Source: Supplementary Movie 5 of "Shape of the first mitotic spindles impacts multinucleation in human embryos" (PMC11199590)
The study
The authors image donated, frozen-thawed human two-pronuclear zygotes live through the first mitosis, using chemical dyes instead of injected DNA or mRNA, and examine the spindle, the chromosomes and the nuclei of the daughter cells.

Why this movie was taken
It is one of several single-embryo examples filmed to compare first mitotic spindles between zygotes. No genetic change or drug treatment is described. SPY505-DNA labels DNA and SPY650-Tubulin labels microtubules; the colours are not stated, but from the dyes and the frames green should be DNA and magenta tubulin. The paper says the tubulin dye also shows the sperm tail, and that cytoplasmic granules pick up both dyes. Single panel, laser scanning confocal, 40x water objective, 60 optical sections 1.25 µm apart, shown as 3D renderings or sections (not stated). Stacks were taken every 10–20 min; the exact interval here is not given. 30 frames; no clock or scale bar is visible in the frames seen.

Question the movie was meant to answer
How do the spindle, its poles and the chromosomes behave during this zygote's first division, and what do the daughter nuclei look like?

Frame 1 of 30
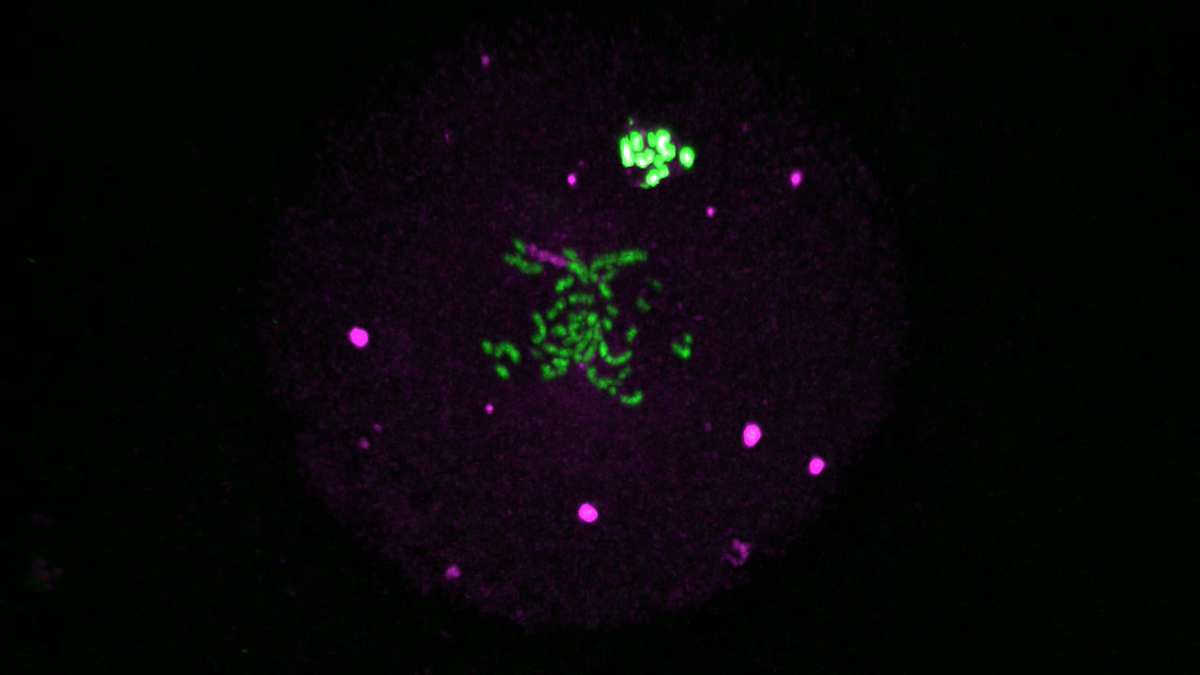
This is a human zygote, a single large cell carrying one maternal and one paternal set of chromosomes, normally 46 in total. The two sets replicate in separate pronuclei and then come together at the first mitosis. In human zygotes generally, the sperm contributes centrioles, yet spindle assembly is slow and depends partly on microtubules nucleated around the chromosomes, so poles can be poorly focused and chromosomes can be misplaced. The movie tests how this zygote builds its poles, gathers its chromosomes and forms daughter nuclei.

The zygote is already in mitosis, probably early prometaphase. SPY505-DNA shows condensed, separate rods with no pronuclear outline, so the envelopes have most likely broken down. Most chromosomes lie in one loose central cluster, where the parental sets cannot be told apart, and a few sit well out on either side. They have not formed a plate. SPY650-Tubulin shows no clear spindle or poles, only faint signal among the chromosomes, so any microtubules there are sparse or too dim to resolve. The short tubulin-positive rod beside the uppermost chromosomes is probably the sperm tail, and the scattered bright spots are probably dye-loaded granules. The intensely stained clumps near the cell edge are probably polar body chromatin, outside this division.

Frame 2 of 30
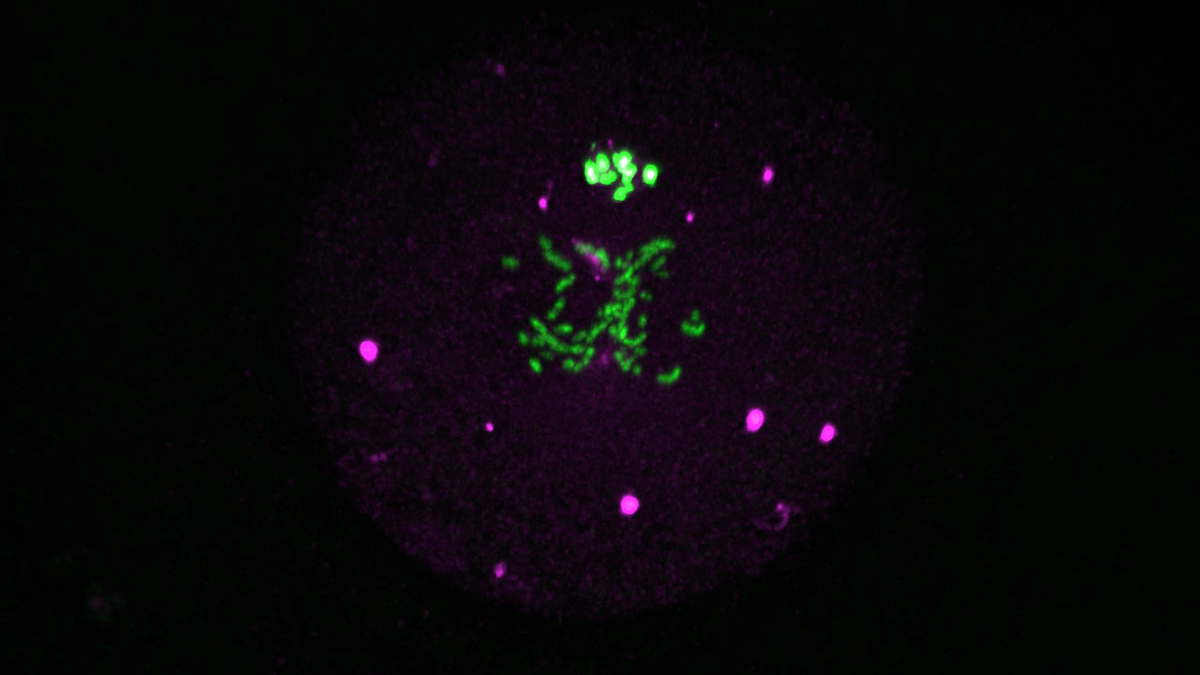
The zygote is still in prometaphase. Its chromosomes are moving actively but have not gathered into a plate. The compact central cluster has opened into a looser network, with chromosomes curving around a DNA-poor space on one side and running as an irregular column on the other. The whole zygote has turned slightly, as the granules and polar body show, but this cannot explain the changed spacing within the cluster. The chromosomes are probably being pulled and pushed by early, poorly organised microtubules. The two groups could be the parental sets, but the DNA dye cannot tell them apart.

SPY650-Tubulin now shows a small, diffuse patch in a notch between the chromosomes on the side away from the polar body. On the opposite side, the presumed sperm tail looks shorter and broader and lies closer to the centre. These could be early sites of microtubule assembly, perhaps future poles, although a tilted tail could look the same. There is still no clear bipolar spindle, and several chromosomes remain peripheral.

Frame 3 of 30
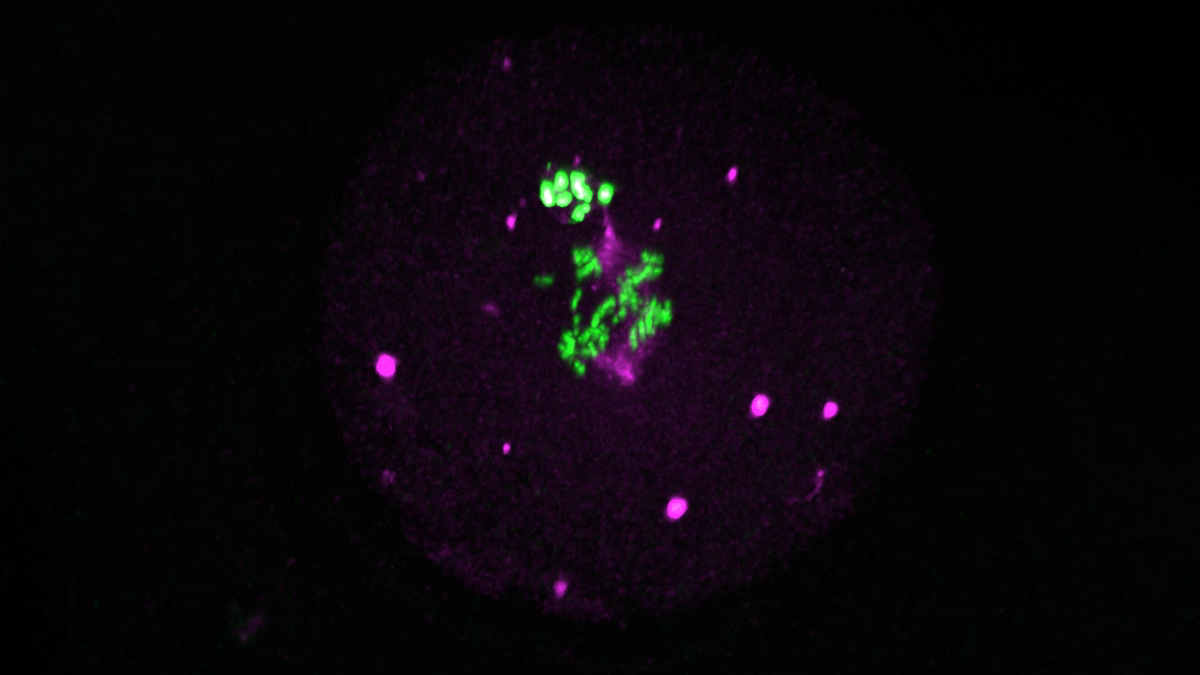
The zygote is now building a bipolar spindle. SPY650-Tubulin has risen strongly at the two sites that were faint before, on opposite sides of the chromosomes. The patch facing the polar body tapers to a point, while the opposite one is broader and less focused. These are probably the forming poles, and microtubules between them remain too dim to follow. The pointed patch appears to reach the polar body, but this may be only overlap in depth.

The chromosomes have been drawn inward along this axis. The outliers on one flank are no longer isolated, and a group of roughly parallel rods now lies on that side, which suggests capture by aligned microtubules. At least one chromosome remains apart on the other flank. Chromosomes still lie along much of the spindle's length, so this is prometaphase without a plate.

The rod that lay beside these chromosomes before any spindle was visible has its place taken by the thin tip of the pointed patch. In human zygotes the sperm axoneme is known to associate with one spindle pole (PMC5992222), so it is probably the sperm tail sitting at this pole, although early pole microtubules could look the same, and the thin curved filament near the cell edge is a rival candidate.

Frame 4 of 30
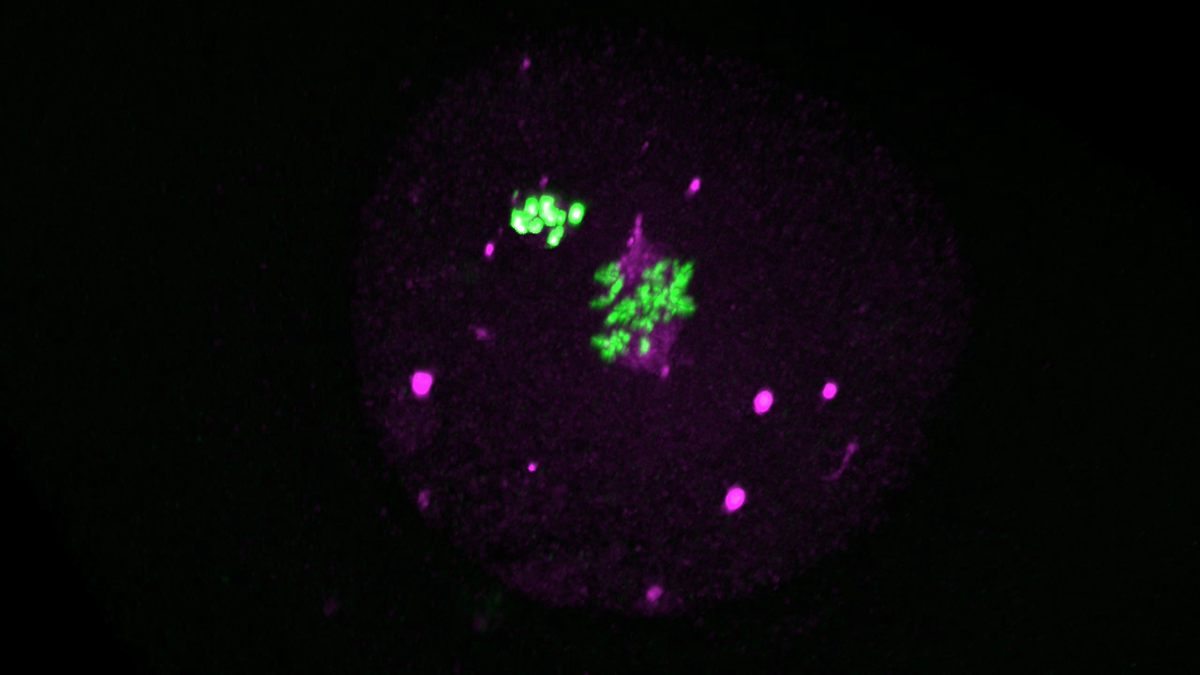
The spindle is consolidating and drawing the chromosomes toward its middle, so the zygote has moved further into prometaphase. SPY505-DNA shows a denser mass with a thick oblique band of chromosomes between the poles, and the chromosome that sat apart on one flank is no longer seen there; it has probably been captured, unless the turn of the zygote now hides it behind others. Congression is incomplete: clusters still lie near each pole on the same flank, so there is no plate.

SPY650-Tubulin now fills a broader area on both sides of the chromosomes, consistent with more microtubules. The two ends differ: one tapers to a thin tip, while the other is wide and blunt, with a small bright spot at one corner that could be a microtubule focus or a granule. The pointed pole now stands clear of the polar body, so their earlier contact was probably overlap in depth. The curved filament, the other sperm-tail candidate, remains far from the spindle.

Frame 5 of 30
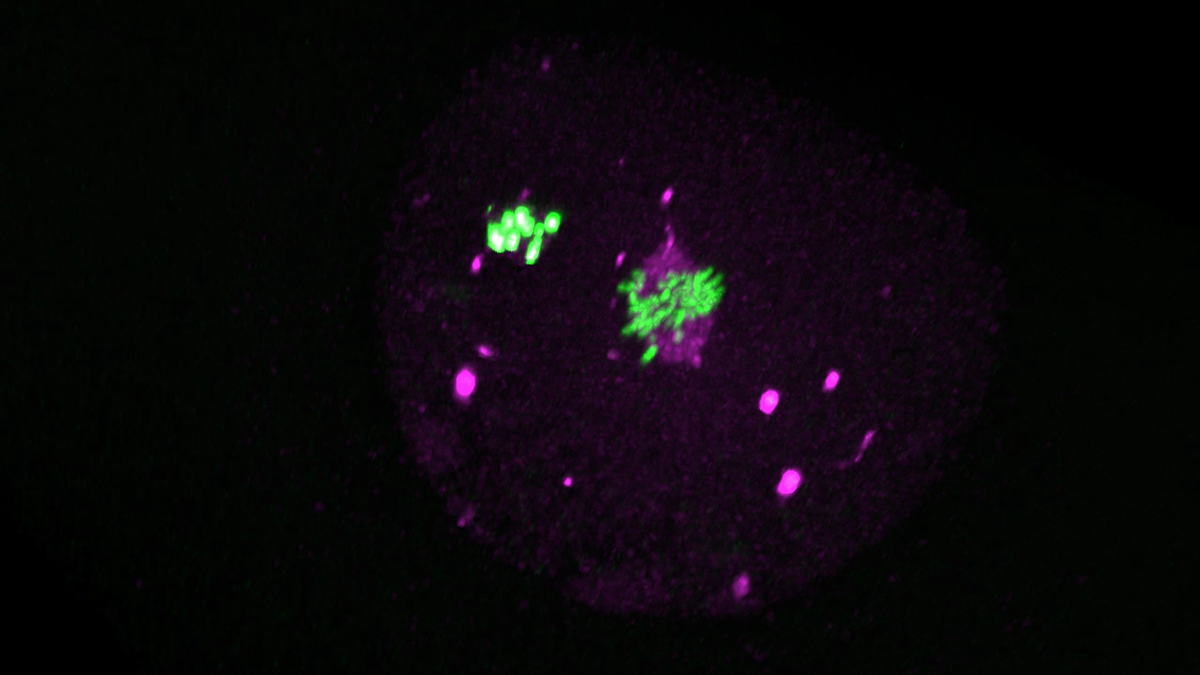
The spindle has brought most chromosomes to its middle, and the zygote is now in late prometaphase. The cluster near the blunt pole has largely merged with the central band, which is denser and lies across the axis between the poles. Microtubule capture and sliding toward the equator probably drove this. Two exceptions remain on the same flank: a small group still curves toward the pointed pole, and one short, bright rod, probably a single chromosome or a tight pair, sits beside the blunt pole, outside most of the tubulin signal. It may be poorly attached or simply late, so alignment is incomplete.

The poles still differ. SPY650-Tubulin forms a broad cone at one end, with a thin, bent strand running outward from its tip. The strand sits where the rod of the first frames became the pole tip, so it is probably the sperm tail, with a microtubule bundle as the alternative. The other end remains wide and squared off. The spot at its corner has kept its place on the spindle while nearby granules shifted, which favours a microtubule focus over a free granule, without proving it.

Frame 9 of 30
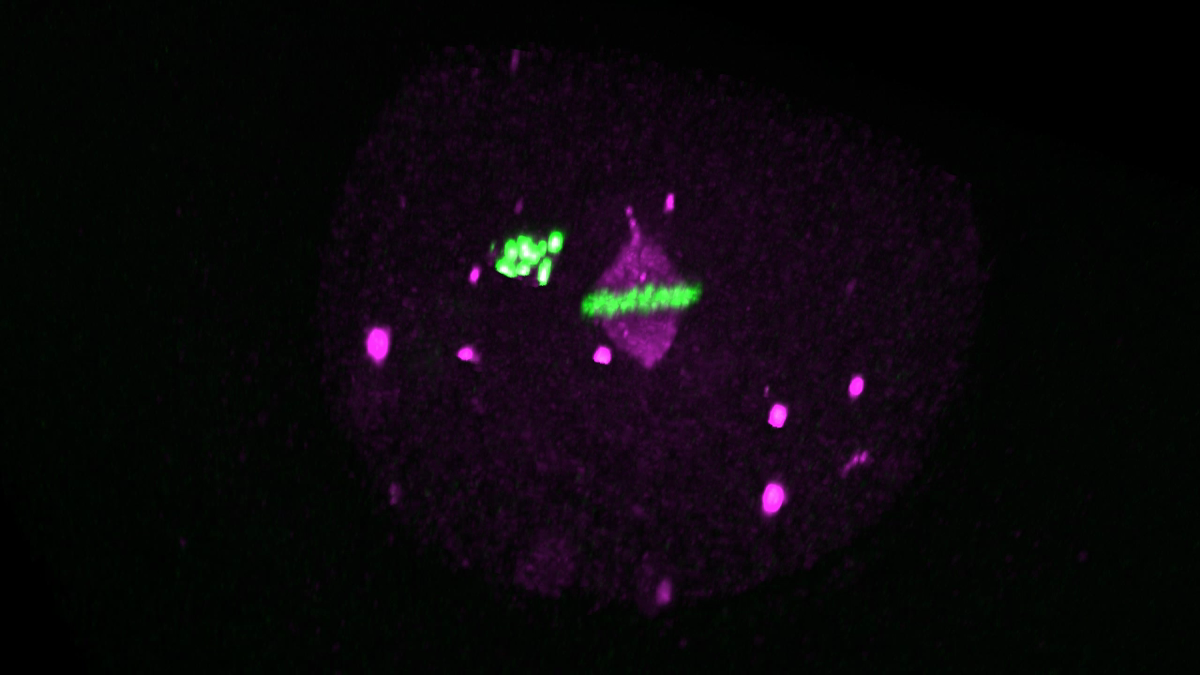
The spindle has completed congression, and the zygote is now in metaphase. The last polar groups, including the late rod beside the blunt pole, joined the equator within one imaging interval, and SPY505-DNA has shown a plate ever since, with no visible outliers. A few chromosomes or arms briefly jutted toward the polar body-side pole before the plate flattened again. The plate has held for three intervals (30–60 min at the stated rates), probably while attachments are corrected and the checkpoint restrains anaphase. Its edges extend beyond the visible tubulin, so the outermost attachments are hard to judge.

The blunt pole narrowed to a tip about where its corner spot had been, so that spot was probably a microtubule focus around which the pole gathered. The opposite pole still carries its beaded strand through every frame. Such persistence fits a sperm tail anchored by its centriole, as known from human zygotes (PMC5992222), although the curved peripheral filament remains a rival candidate.

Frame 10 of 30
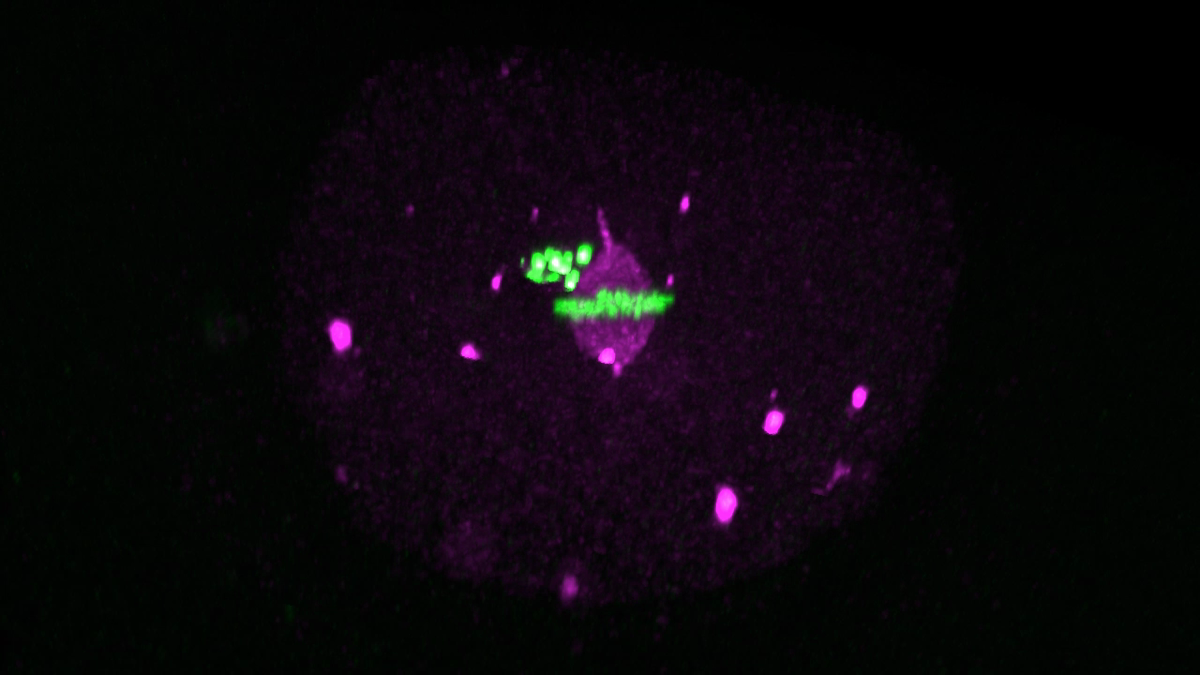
The zygote remains in metaphase, with the plate held for a fourth interval (about 40–80 min at the stated rates). SPY505-DNA still shows one continuous band across the spindle with no polar outliers. Its middle looks thicker, with small gaps between chromosomes, while both ends stay thin. Chromosomes oscillating on their attachments, or the zygote's turn exposing the plate obliquely, could explain this. The earliest loosening of sister chromatids is also possible, but two separate sets are not visible.

The spindle has kept its length, as expected while its forces stay balanced in metaphase. The strand persists at the polar body-side pole, while the opposite pole gains a small tubulin-positive knob, either a tighter microtubule focus or an overlapping granule.

The polar body and a large granule now overlap the spindle. Because the polar body and spindle shifted in opposite directions, as expected at different depths in a turning cell, this is probably overlap rather than contact.

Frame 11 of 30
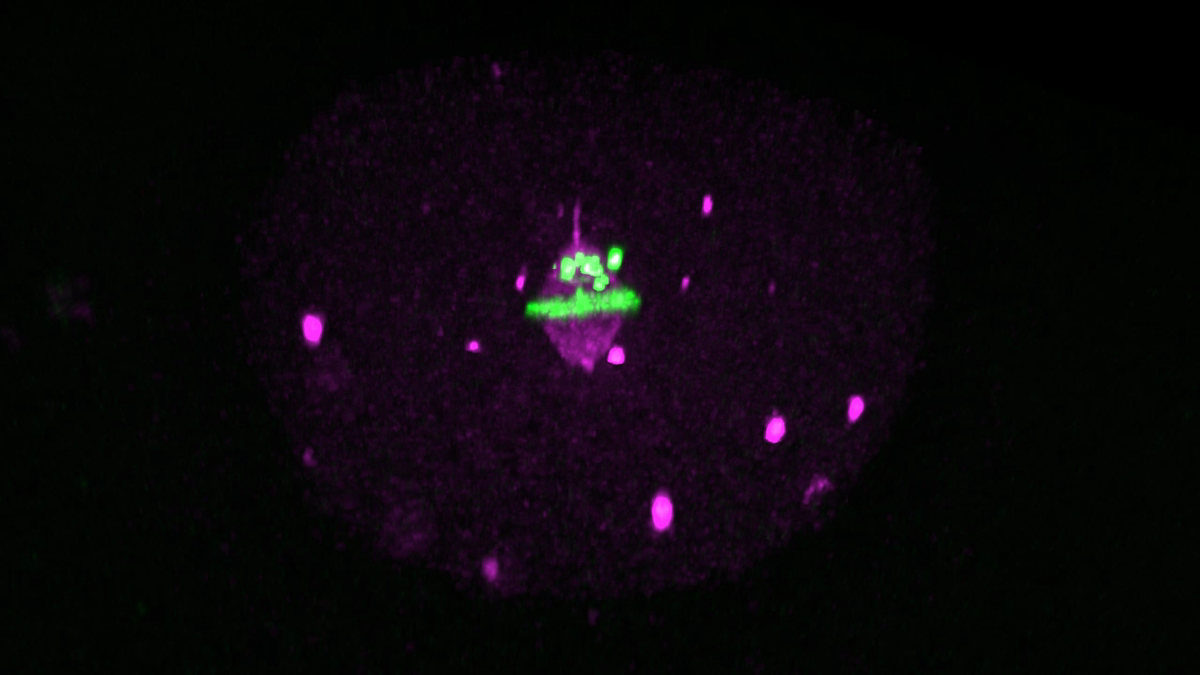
The zygote is still in metaphase, with the plate now held for a fifth interval (about 50-100 min at the stated rates). Sister chromatids have not separated: SPY505-DNA shows a single band, and the small gaps seen in its middle have closed rather than widened. That argues against the early chromatid loosening I considered and favours oscillation or a changed viewing angle. A small peak of DNA projects from mid-plate toward the polar body-side pole, probably a chromosome or arm making a brief excursion. The checkpoint is probably still restraining anaphase, although the movie does not report its activity.

The large granule has slid off the spindle, but the knob stays at the tip of the half-spindle opposite the polar body, supporting a microtubule focus there. The strand likewise stays fixed to the other pole. The polar body has now shifted across that half-spindle without deforming it or the plate, which strengthens the case for overlap in depth.

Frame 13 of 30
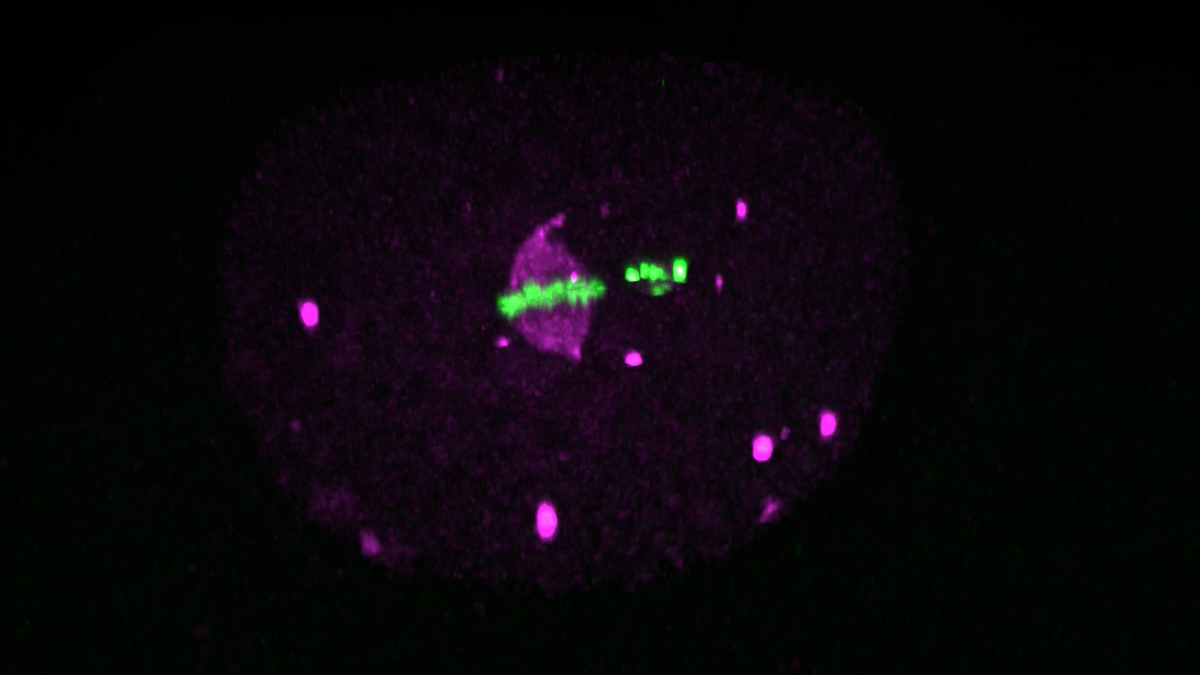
The zygote is still in metaphase, with the plate now held for a seventh interval (about 70–140 min at the stated rates). SPY505-DNA remains a single band across the spindle, so the sister chromatids have not visibly separated. The plate's faces look somewhat more toothed, with short projections and narrow gaps. These are probably chromosome arms and small oscillations seen at a new angle. The peak seen mid-plate earlier is no longer distinct, consistent with a brief excursion.

The polar body has moved clear of the spindle, which confirms that their contact was overlap in depth. SPY650-Tubulin now shows both half-spindles filled, but their poles are unequal. The half-spindle opposite the strand has become skewed, ending in an oblique edge with its tip at one corner instead of a central point, so its microtubules are probably less well gathered there, unless tilt exaggerates the slant. The strand-bearing pole still tapers, into a hooked stub. The strand was long one interval ago, so its shortening within one step fits tilting or bending of a sperm tail better than loss of microtubules.

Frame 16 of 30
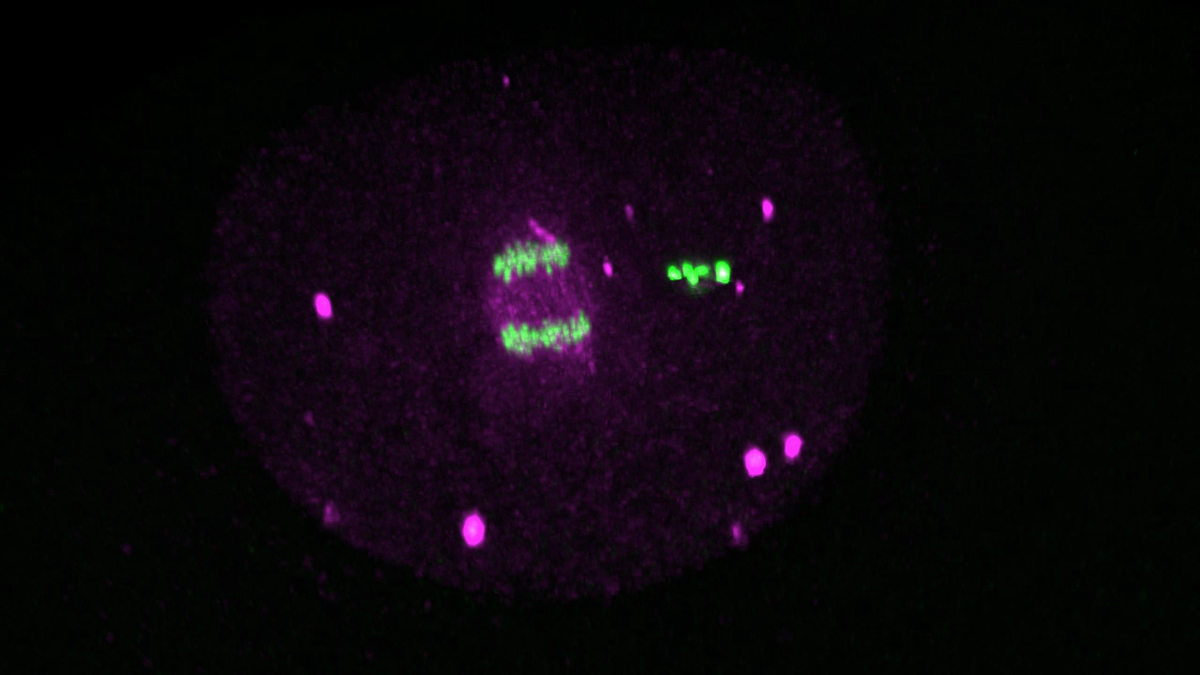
The zygote has entered anaphase, separating its sister chromatids into two opposed sets within a single imaging interval, after the plate had held for about nine (roughly 90–180 min at the stated rates). This all-at-once split probably means the checkpoint was satisfied, activating APC/C and separase to cut cohesin. Just before it, the pole opposite the strand had spread into a broad, nearly flat edge with tubulin-dense corners, while the strand-bearing pole still tapered, so the zygote went into anaphase with one poorly focused pole. SPY505-DNA now shows two roughly parallel bands, each narrower than the old plate, with short arms trailing inward, as expected when kinetochores lead toward the poles. No lagging chromosome or bridge is visible between them, though a small missegregation could be missed.

The sets lie close to the former pole positions, so kinetochore-fibre shortening probably did much of the work, with pole separation hard to judge. SPY650-Tubulin has dimmed from a filled spindle to faint fibres between the sets, probably the early central spindle, plus a diffuse halo that may be growing astral microtubules. The bright rod at the strand-bearing pole outlasts this remodelling, favouring a sperm tail over a microtubule bundle. No cleavage furrow is visible yet.

